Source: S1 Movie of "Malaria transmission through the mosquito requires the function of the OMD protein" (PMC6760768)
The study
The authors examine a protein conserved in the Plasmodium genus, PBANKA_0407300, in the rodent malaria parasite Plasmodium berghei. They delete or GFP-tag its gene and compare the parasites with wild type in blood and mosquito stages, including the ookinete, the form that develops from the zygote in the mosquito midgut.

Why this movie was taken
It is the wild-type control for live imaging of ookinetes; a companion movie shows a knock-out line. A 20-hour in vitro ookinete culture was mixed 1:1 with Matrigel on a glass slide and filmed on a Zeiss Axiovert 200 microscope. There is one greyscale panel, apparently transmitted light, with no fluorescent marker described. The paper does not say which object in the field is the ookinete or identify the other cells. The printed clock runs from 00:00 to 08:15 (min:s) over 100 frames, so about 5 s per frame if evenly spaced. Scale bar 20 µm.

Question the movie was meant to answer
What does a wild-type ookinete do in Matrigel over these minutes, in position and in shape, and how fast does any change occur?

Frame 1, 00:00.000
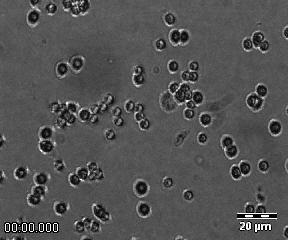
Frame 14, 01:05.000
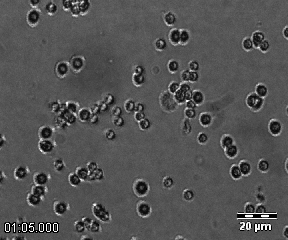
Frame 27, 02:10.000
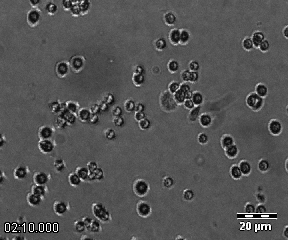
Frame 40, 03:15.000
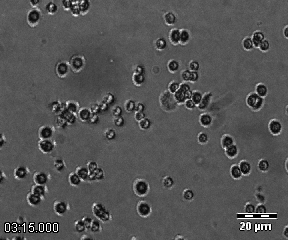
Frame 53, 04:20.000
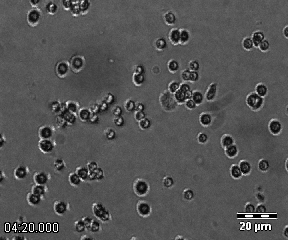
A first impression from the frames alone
The body axis swings back and forth quasi-periodically, about once every 1-1.7 min, more slowly when gliding slows. Seen by eye: the axis is most oblique near 01:40, 02:30, 03:50, 05:15 and 07:00, and most in line with the later upward path near 01:05, 02:10, 03:10, 04:40 and 06:15. Intervals seem to lengthen from about 1 min beside the cluster to about 1.5 min or more in the slow phase. The notes treat these as separate steering events. Known: ookinetes elsewhere move on corkscrew paths. Inference: they may be successive turns of one rotation coupled to advance, so that apparent steering is the projection of a rolling curved cell. Cell contacts confound the early cycles.

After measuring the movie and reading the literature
Gliding malaria ookinete's body axis swings repeatedly
In one wild-type malaria ookinete gliding through gel, the body tilted one way five times, 65-100 seconds apart, as its apparent bend changed side, which fits the corkscrew gliding already measured in 3D for this parasite but does not prove it.

Two things speak against the claim and come first. The rhythm is not established: five swings with drifting intervals give no spectral peak above red noise. And rolling cannot be tested here: it needs 3D imaging or an internal mark, and I found no mark crossing the body.

The swings themselves are real in the one wild-type cell filmed. It glides about 40 µm in eight minutes, quickly past a cluster of red blood cells and slowly in open gel. I measured its axis in all 100 frames, by hand-marked ends in the first half and by masks throughout. Tilt peaks at 1:40, 2:45, 3:55, 5:15 and 6:55; all ten extremes fall within 15 s of the times given by eye. Only four of the ten lie in free gel. Beside red cells the swings are just 4-7° by hand against 13-16° by mask, so contact may shape them.

Intervals lengthen from 65 to 100 s as speed falls from 7.3 to 2.6 µm/min, but path per cycle also falls, from about 8 to 4 µm. So the swing slows with gliding, yet nothing supports a fixed advance per turn. With four intervals, slowing cannot be separated from time or from leaving the red cells.

The apparent bend changes side ten times, and the cell turns toward its bent side at a rate that follows speed times curvature. With tilt and bend from separate masks the relation holds in free gel (r 0.81, p 0.02), but the slope is about 2 rather than 1. A stiff curved cell rolling as it advances would do this. So would a cell that actively bends left and right. Changing length and contrast favour movement out of the plane.

The companion mutant, which does not glide, shows 0-2 tilt maxima, no spectral peak, at most one change of bend side and no turning-bend link. It is one cell of another genotype, so it shows only that the measurement does not create swings by itself.

The source paper reports speed but no turning or helix. The behaviour is known: in PMC4286792, 43 of 52 wild-type tracks in Matrigel were helical with a period of 1.6 ± 0.4 min, and slowed cells had longer periods and shorter pitch. PMC3402405 found helical gliding in 84% of motile cells.

I conclude: swings confirmed in 1 of 1 gliding cells; rhythm not proven; rolling likely but untested; phenomenon already known. Only the change within a single slowing cell is left as new, and it is weak.

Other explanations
(1) Active in-plane bending or tip steering, with the body following. About 20%. It predicts the same turning-bend link, so checks do not exclude it. Against: published helical tracks; length and contrast changes. The mutant stretches without alternating bend, but it is another genotype that does not glide.

(2) Deflection by red blood cells as the main cause. About 10%; likely contributes at about 0:55-4:20. For: a small red cell is pushed at frames 14-20 and the ookinete squeezes past others. Against: 4 of 4 free-gel extremes (4:35, 5:15, 6:15, 6:55) still swing, by 17-33°.

(3) Measurement artefact. Under 5%. Against: 4 of 4 usable thresholds agree; drift under 1 px; the same kind of measurement on the mutant finds no rhythm. For: late outlines are stubby (17 x 12.5 px), hand swings in contact are small, and the hand points were placed after the claim was read.

(4) Irregular wandering of direction with no rhythm. Not excluded by five cycles (p 0.33-0.44); it concerns the rhythm, and can coexist with any cause above.

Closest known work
Nearest: PMC4286792 (opened). 3D tracking of P. berghei ookinetes in Matrigel: left-handed helix in 43 of 52 tracks, period 1.6 ± 0.4 min, pitch 12.6 µm, radius 2.2 µm; helix attributed to cell shape. Cytochalasin D slowed cells (10.5 to 4.3 µm/min), lengthened the period to 2.4 min and cut pitch to 8.0 µm (6 helical tracks); in vivo period 3.7 min, pitch 4.4 µm. Same: organism, gel, period range, and slower cells having longer period and shorter pitch. Differs: position tracks compared between groups, not body tilt and bend within one slowing cell. That within-cell detail is all that is left as new, from n = 1.

PMC3402405 (opened): 84% of motile wild-type ookinetes in Matrigel glide helically at 6.8 µm/min; IMC1h knock-outs go straight. No tilt or period in the passages read.

PMC8033522 (opened): ookinete paths go from circular to linear with gel stiffness; no body rotation in the passages read.

PMC3906025 (not opened; abstract): Toxoplasma corkscrew paths in Matrigel.

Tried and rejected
Moving-median segmentation failed where red cells moved. Loose dark masks merged with a grey shadow near frames 29-53 and gave false tilts; narrower masks fixed this, and thresholds 22-28 were dropped because they broke up the faint cell. Fixed distance per swing was tested and not supported. The "slope near 1" argument was dropped after separate masks gave about 2. The kymograph for a rolling mark was inconclusive. The first mutant trace had mask breaks and was replaced by joined masks.

